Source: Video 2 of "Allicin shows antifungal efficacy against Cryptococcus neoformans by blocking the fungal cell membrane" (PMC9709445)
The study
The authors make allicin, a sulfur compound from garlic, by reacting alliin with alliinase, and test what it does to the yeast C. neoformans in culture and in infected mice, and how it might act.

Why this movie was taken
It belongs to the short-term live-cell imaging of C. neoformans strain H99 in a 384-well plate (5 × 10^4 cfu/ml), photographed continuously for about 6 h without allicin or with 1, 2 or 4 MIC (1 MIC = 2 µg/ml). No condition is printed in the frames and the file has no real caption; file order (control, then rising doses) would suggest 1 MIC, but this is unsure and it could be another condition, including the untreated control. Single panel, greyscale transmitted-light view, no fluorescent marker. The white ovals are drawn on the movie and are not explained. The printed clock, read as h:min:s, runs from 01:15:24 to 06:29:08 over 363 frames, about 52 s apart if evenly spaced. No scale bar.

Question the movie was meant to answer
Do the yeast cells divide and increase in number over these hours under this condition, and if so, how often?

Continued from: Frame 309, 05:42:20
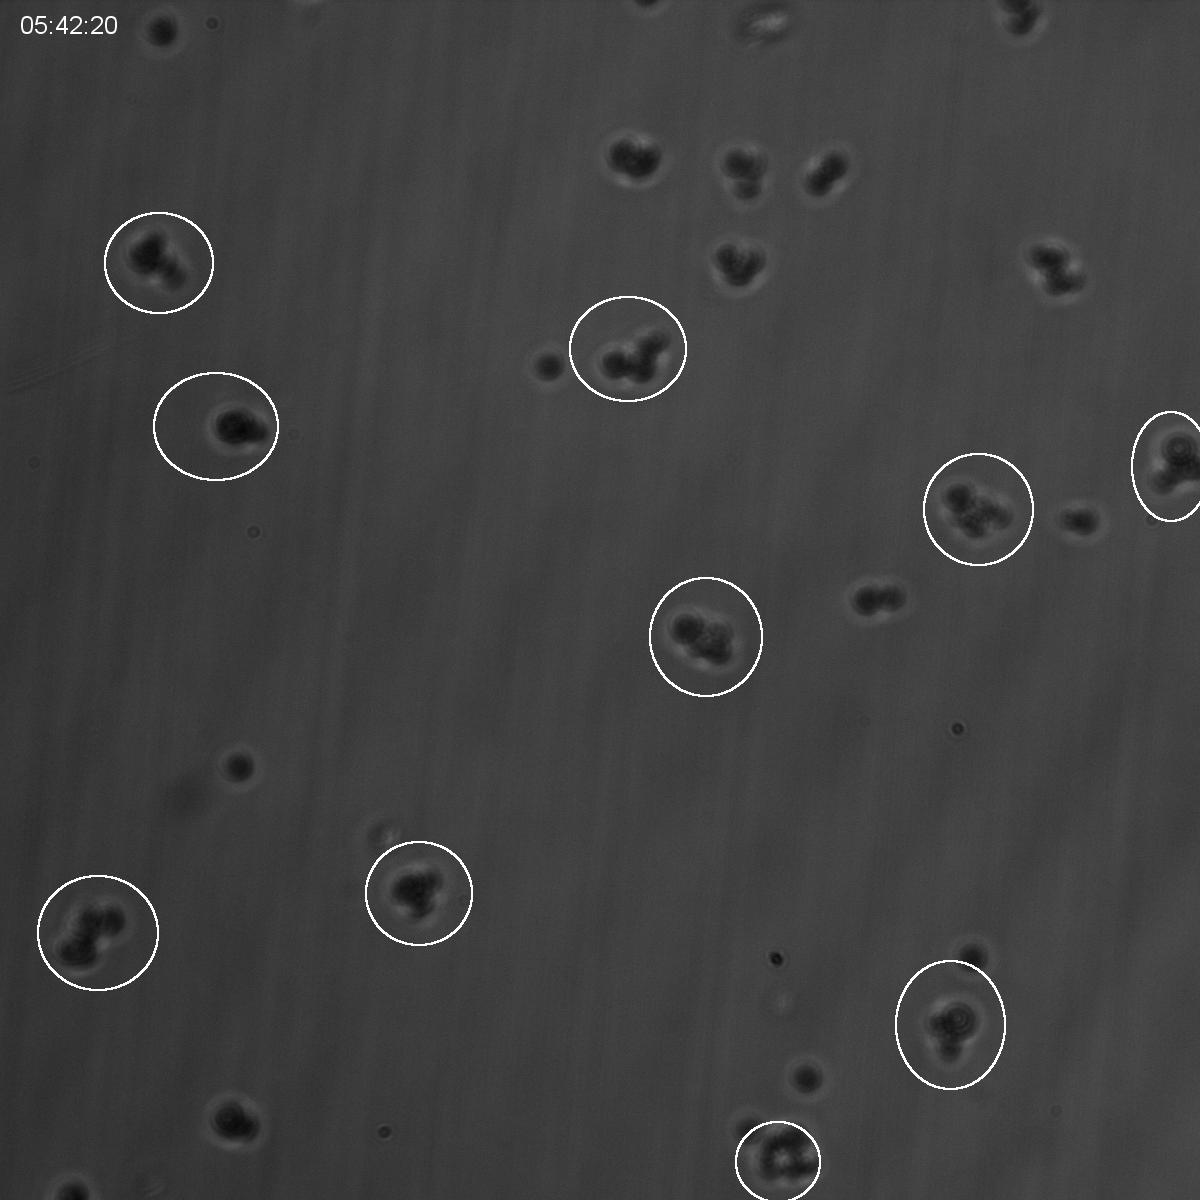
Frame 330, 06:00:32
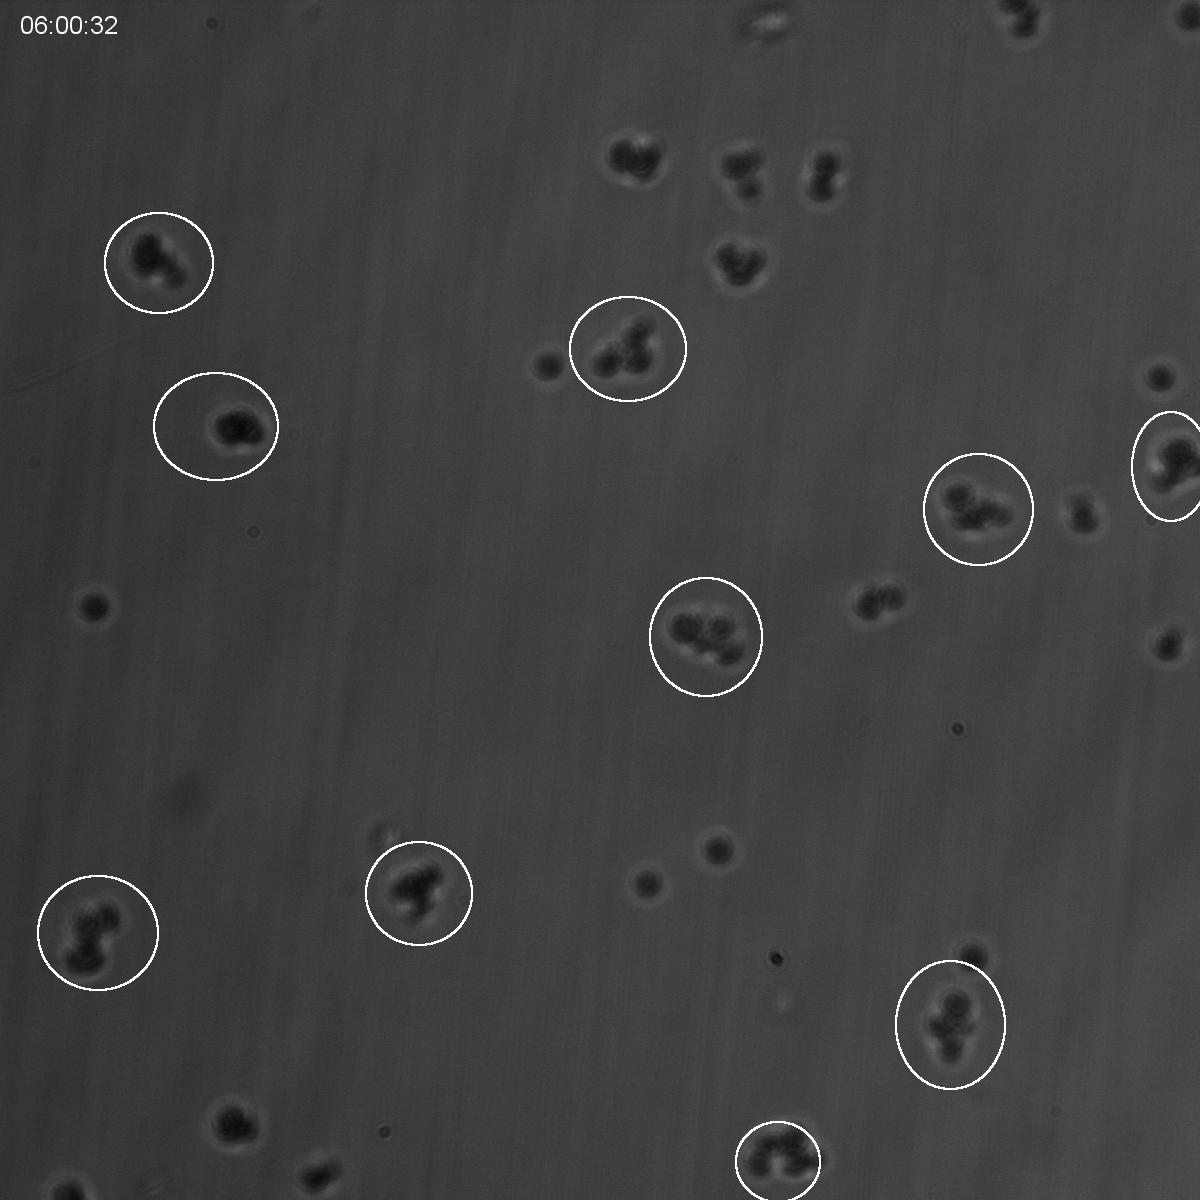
The yeast keep adding bodies within their attached groups. Right of the central oval, the cell that budded at about 04:00 gains a third lobe at the junction with its daughter from about 05:50, with no arrival, so roughly 110 minutes separate its two visible buds and the first daughter is still attached. In the central oval, a compact group opens at about 05:56 into about five distinct lobes with no arrival, consistent with enlarging daughters pushing apart, though unfolding could contribute.

A round cell touching the upper left of the bottom oval's group lifts off by about 05:44 and drifts away behind the round cell seen earlier. It had been rolling around the group's edge, so it is more likely a passer-by than a daughter, and its origin was not seen. Neither shows a bud.

The newly budded cell beside the right-hand oval swings repeatedly with its bud, so they remain joined, and the second-left cell keeps its bud, strengthening the case against permanent arrest. The lower-right group's new outline, now about five lobes, appears quickly enough to be mostly tilt revealing existing cells. The small cell by the upper-middle oval stays unbudded. Groups remain near 30, with departures replaced by arrivals at the edges.

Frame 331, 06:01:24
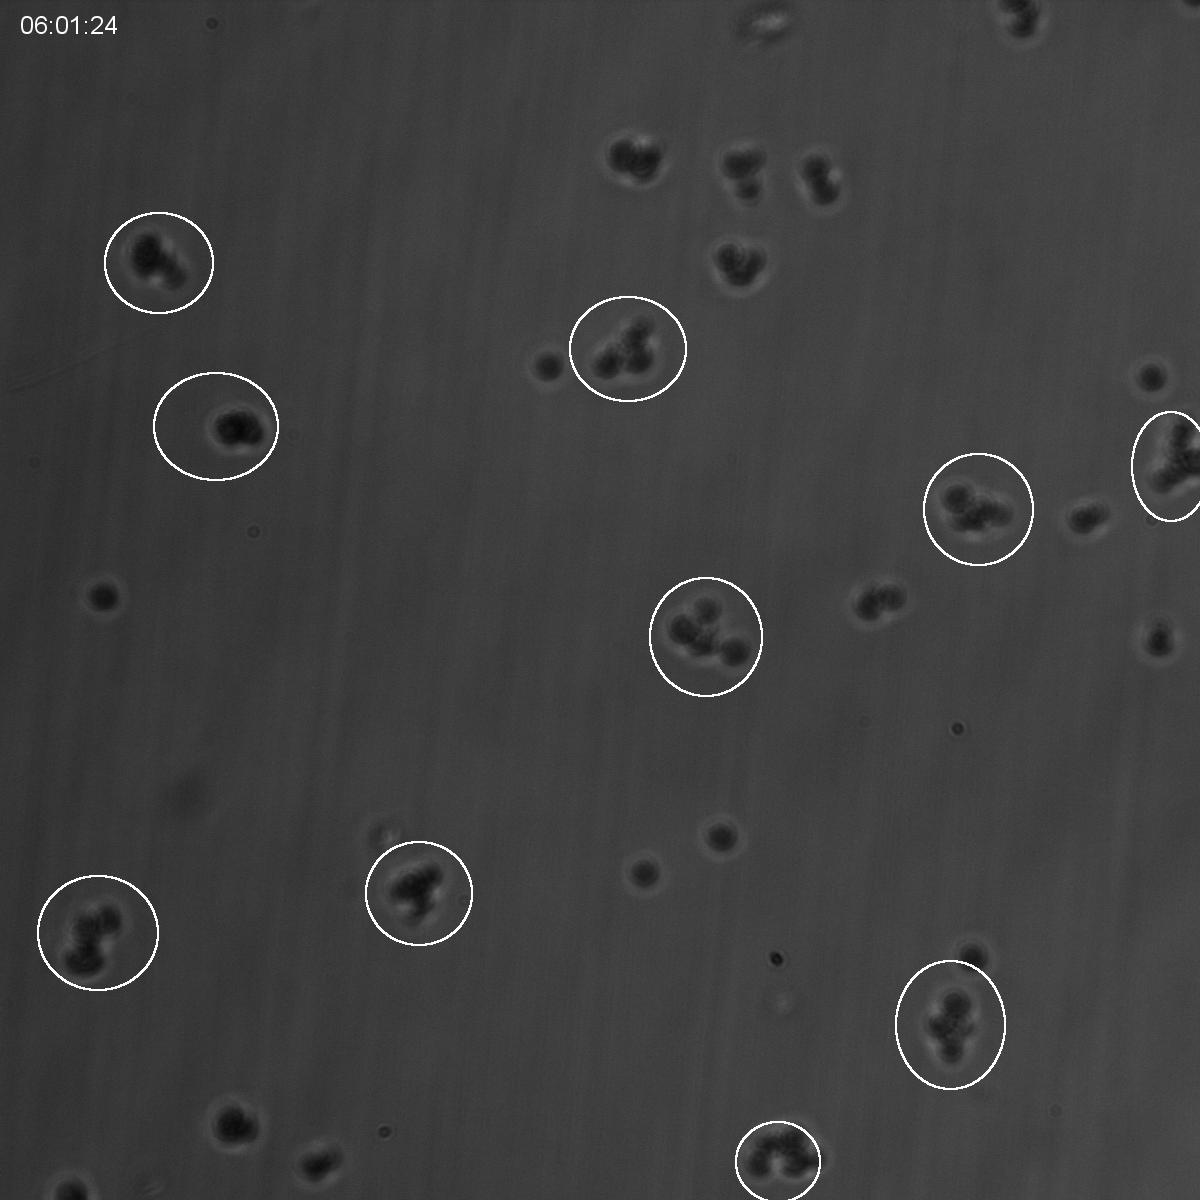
The yeast make no measurable progress through budding in these 52 seconds, but the central oval's attached group shows how flexible its joins are. Its upper lobe swings upward and its lower-right lobe shifts outward while the left one holds its place, with no cell arriving or leaving. Wall growth is far too slow for this, so I now favour unfolding over my earlier suggestion that enlarging daughters pushed the group open. The lobes probably turn about narrow necks or adhering walls where septation may already be complete, which could precede release.

The right-edge oval's group likewise presents an extra upper lobe, too quickly for growth; it turned or came in from beyond the edge. The budded cell beside the right-hand oval swings its bud sideways without losing it. The two free round cells above the bottom group drift slightly farther apart, still unbudded, while the second-left cell's bud and the stuck round cell by the upper-middle oval are unchanged.

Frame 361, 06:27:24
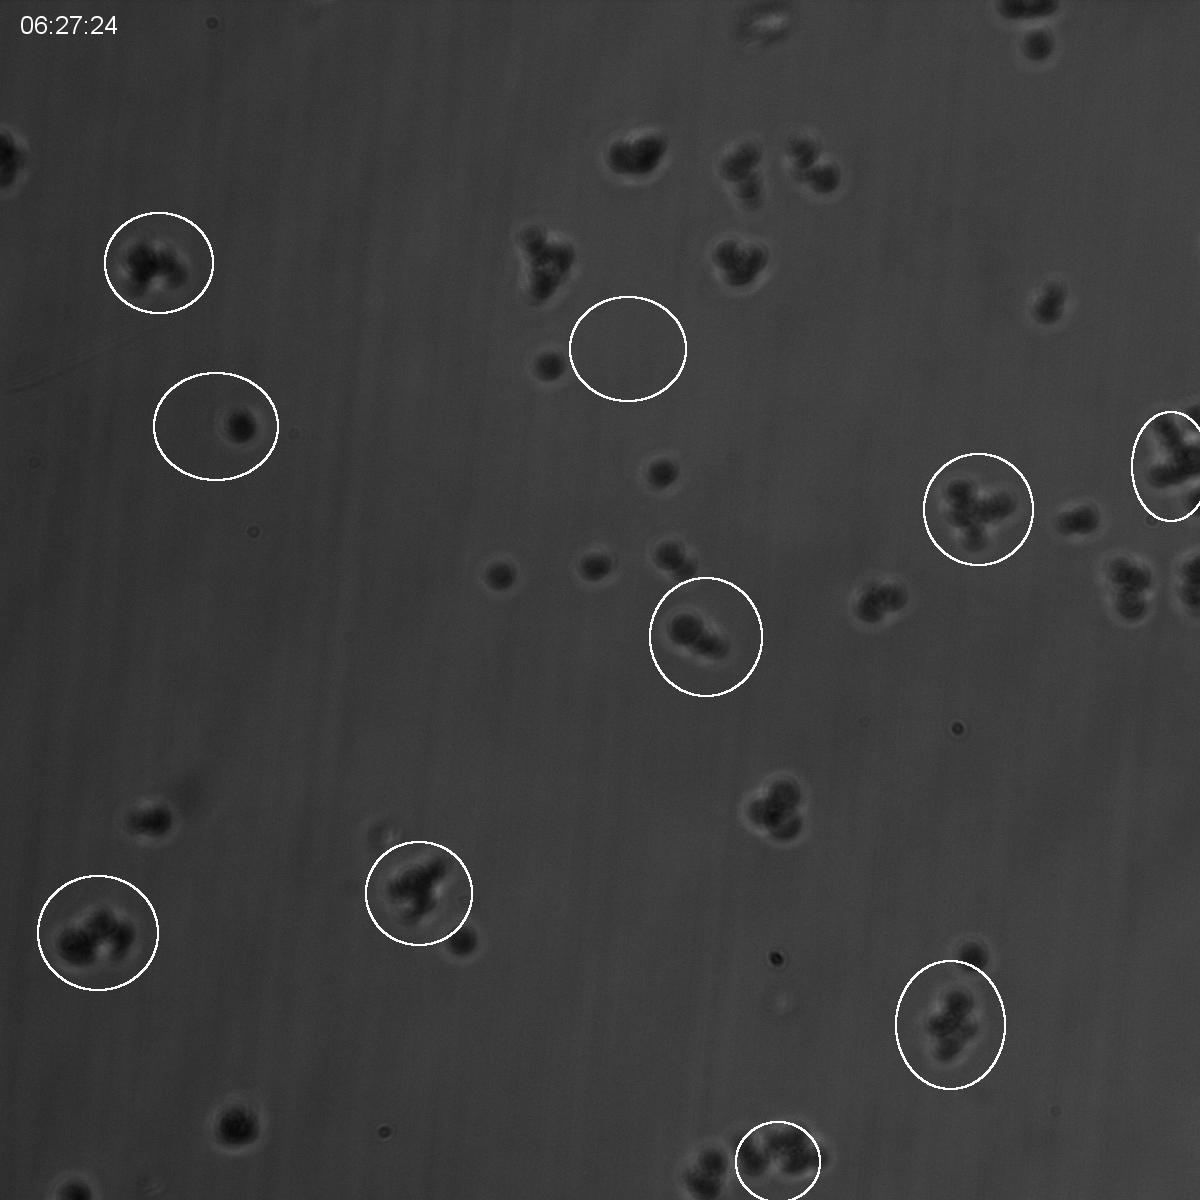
The central oval's group now breaks up in two steps, a clear sequence of daughter release. Its lower-right lobe swings around the group and leaves as a round cell at about 06:04; about 14 minutes later the upper lobe, which had swelled in place since about 04:25, pulls away carrying a bud of its own, leaving a budded or dumbbell-shaped pair anchored. The round cells passing nearby account for neither. Septation was probably already complete, with flow breaking residual wall adhesion.

The second-left oval gives another release. At about 06:06 its body opens in place, with no cell arriving, and a group of two or three lobes swings off, leaving one round cell with about half the former outline area. That single-looking cell had therefore been a stack of mother and daughters overlapping along the line of sight, which ends the case for arrest there and shows how easily buds can hide.

The right-hand oval's group gains a distinct lower lobe without an arrival, fitting bud growth, with tilt possible. The group near the top, right of centre, opens at about 06:10 from two lobes into at least three. The upper-middle group leaves intact with about five or six lobes, and the small round cell beside it remains unbudded. The round cell by the lower-middle group drifted in.

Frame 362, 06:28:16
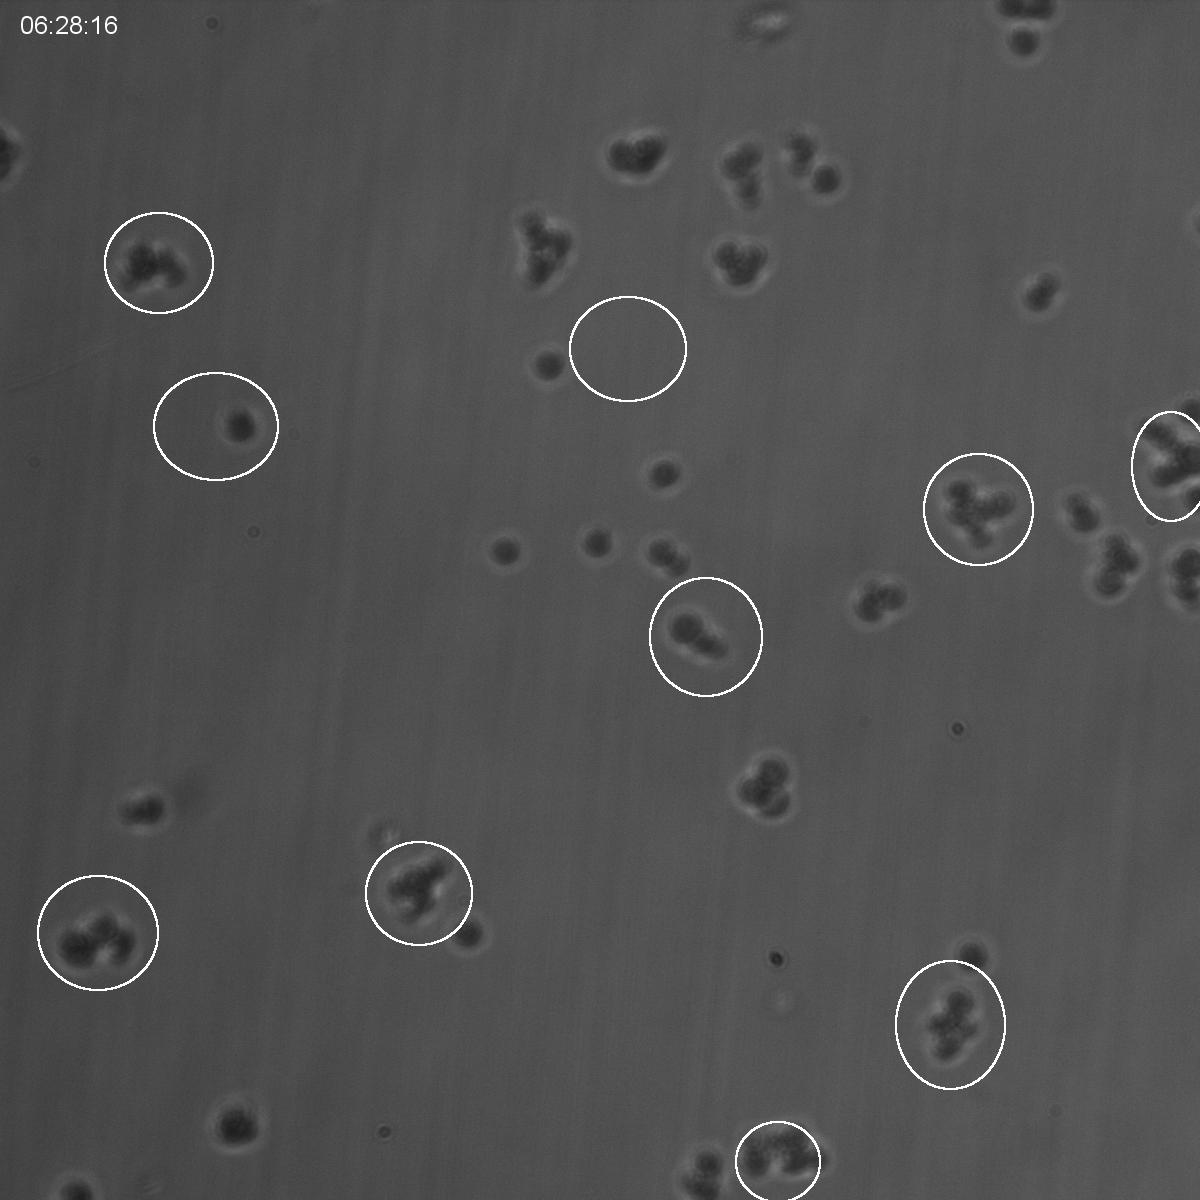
The yeast make no measurable progress through budding in these 52 seconds, as expected, but one more attachment gives way, and this one can be counted as a release. In the small group near the top, right of centre, a round cell parts from its lobed partner and now stands just clear of it. The group descends from a single round cell that was already anchored there by 01:50, budded at about 02:45 and gained lobes without any visitor joining, so these are mother and descendants. Septation was probably finished, with flow breaking the residual wall contact.

The central oval's remaining pair stays joined and in place, while the budded cell recently freed from it lingers nearby, turning slightly with its bud attached. The right-hand oval's group keeps its lower lobe, so that lobe is at least firmly held. Beside it, the budded cell swings upright with its bud as a multi-lobed group drifts almost against it, a new contact rather than growth. The round cell in the second-left oval shows no bud, as expected about 20 minutes after its group left; the one by the upper-middle oval still shows none, leaving long G1 or arrest unresolved there.

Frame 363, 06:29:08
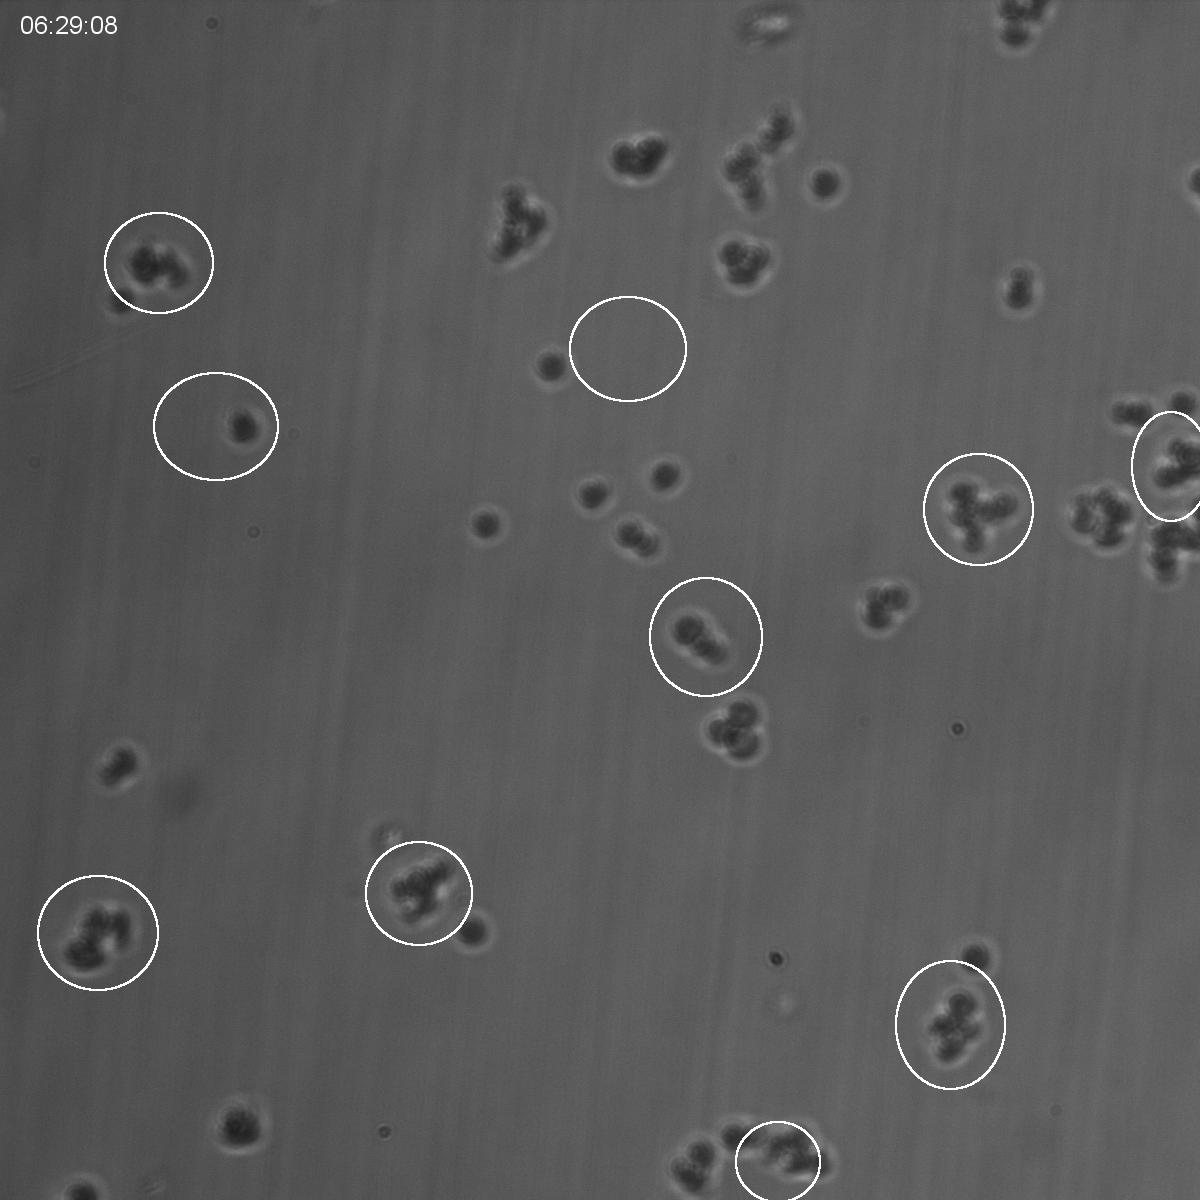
The yeast make no measurable growth in these last 52 seconds, but flow makes and breaks several contacts. The multi-lobed group beside the right-hand oval now presses against the budded cell, building a larger cluster by collision. At the right-edge oval, the elongated upper body pulls clear of the anchored group; it had come into view when that group opened, with no cell seen to arrive, so a released daughter pair is more likely than a visitor, though the group lies at the field edge. Near the top, the lobed partner drifts onto a neighbouring group, widening the gap to its former round partner. A round lobe also stands out beside the upper-left oval's group, either swung out or just released.

Overall, mostly single or once-budded cells have given way to many three- to six-lobed groups, even among drifting cells. Anchored cells followed throughout show new buds roughly every one and a half to two hours, so several lineages completed about two rounds, with wall separation lagging. Some contacts formed by collision, and flow prevents a true population rate. The condition stays unknown, but budding was not blocked.

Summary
Cryptococcus yeast multiply by budding: a mother grows a bud, the nucleus moves into it and divides, a septum closes between the two, and the daughter finally comes free as the wall parts. At 01:15 the field held about 30 mostly round, single cells. By 01:53 well over half carried buds, and by 02:54 nearly all did, probably as they resumed growth.

Slow flow continually moved non-motile cells in and out, so numbers in the field did not track births, and collisions built false clusters. Anchored cells tell more. The right-hand oval's cell, budded at 01:51, gained further lobes at about 03:20, 04:35 and 05:20 and had five or six by 06:29; the upper-middle, lower-right and bottom groups grew similarly. A cell that lodged round right of the central oval budded at about 04:00 and again at about 05:50. Daughters parted in view at about 03:54 (central), 04:02 (left of the upper-middle oval), 04:24 (top of the lower-right oval), 04:27 (right of the right-hand oval), 06:04–06:18 (central again), 06:07 (second-left) and 06:28 (near the top). Bud to release took about 1.5 to 2 hours in the two cells followed throughout.

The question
Yes, the cells divide. Several were followed from round cell to bud to release, and anchored groups gained lobes without any arrival. Individual lineages put out new buds roughly every 1.5 to 2 hours, about two rounds in five hours; in other work, cells in rich medium at 30 °C budded about every 75 minutes (PMC5137879). Flow, tilt and stacked buds prevent a population rate, and cell groups stayed near 30–40 only because cells left or remained attached. The condition is not shown. In the paper's Video 1, over the same hours, four followed round cells enlarged but never visibly budded and a fifth stayed two-lobed. This movie is therefore probably the less inhibited of the two, possibly untreated, but neither file is labelled.

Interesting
1. Daughters often stay attached while new lobes appear (right-hand oval, 01:51–06:29). Wall separation may lag behind septation, or capsule may hold finished cells together. I am confident that groups persist, but unsure of the cause. Staining chitin and nuclei, and comparing an acapsular mutant without flow, would separate these.

2. Freed daughters differ. The one right of the right-hand oval budded about 55 minutes after release, but those left at 04:02 and 04:24 showed no bud by 06:29, more than two hours later. They could be in long G1, arrested, dead or hiding a bud: the second-left cell looked single and round for hours, yet opened into several cells at 06:06. Viability and DNA dyes, z-stacks and longer filming would help.

3. The share of budded cells rises sharply between 01:15 and 02:54, suggesting a shared exit from lag. Confidence is moderate, because flow changes the cells sampled. Immobilised cells with a budding or cell-cycle reporter, with and without allicin, would test it.

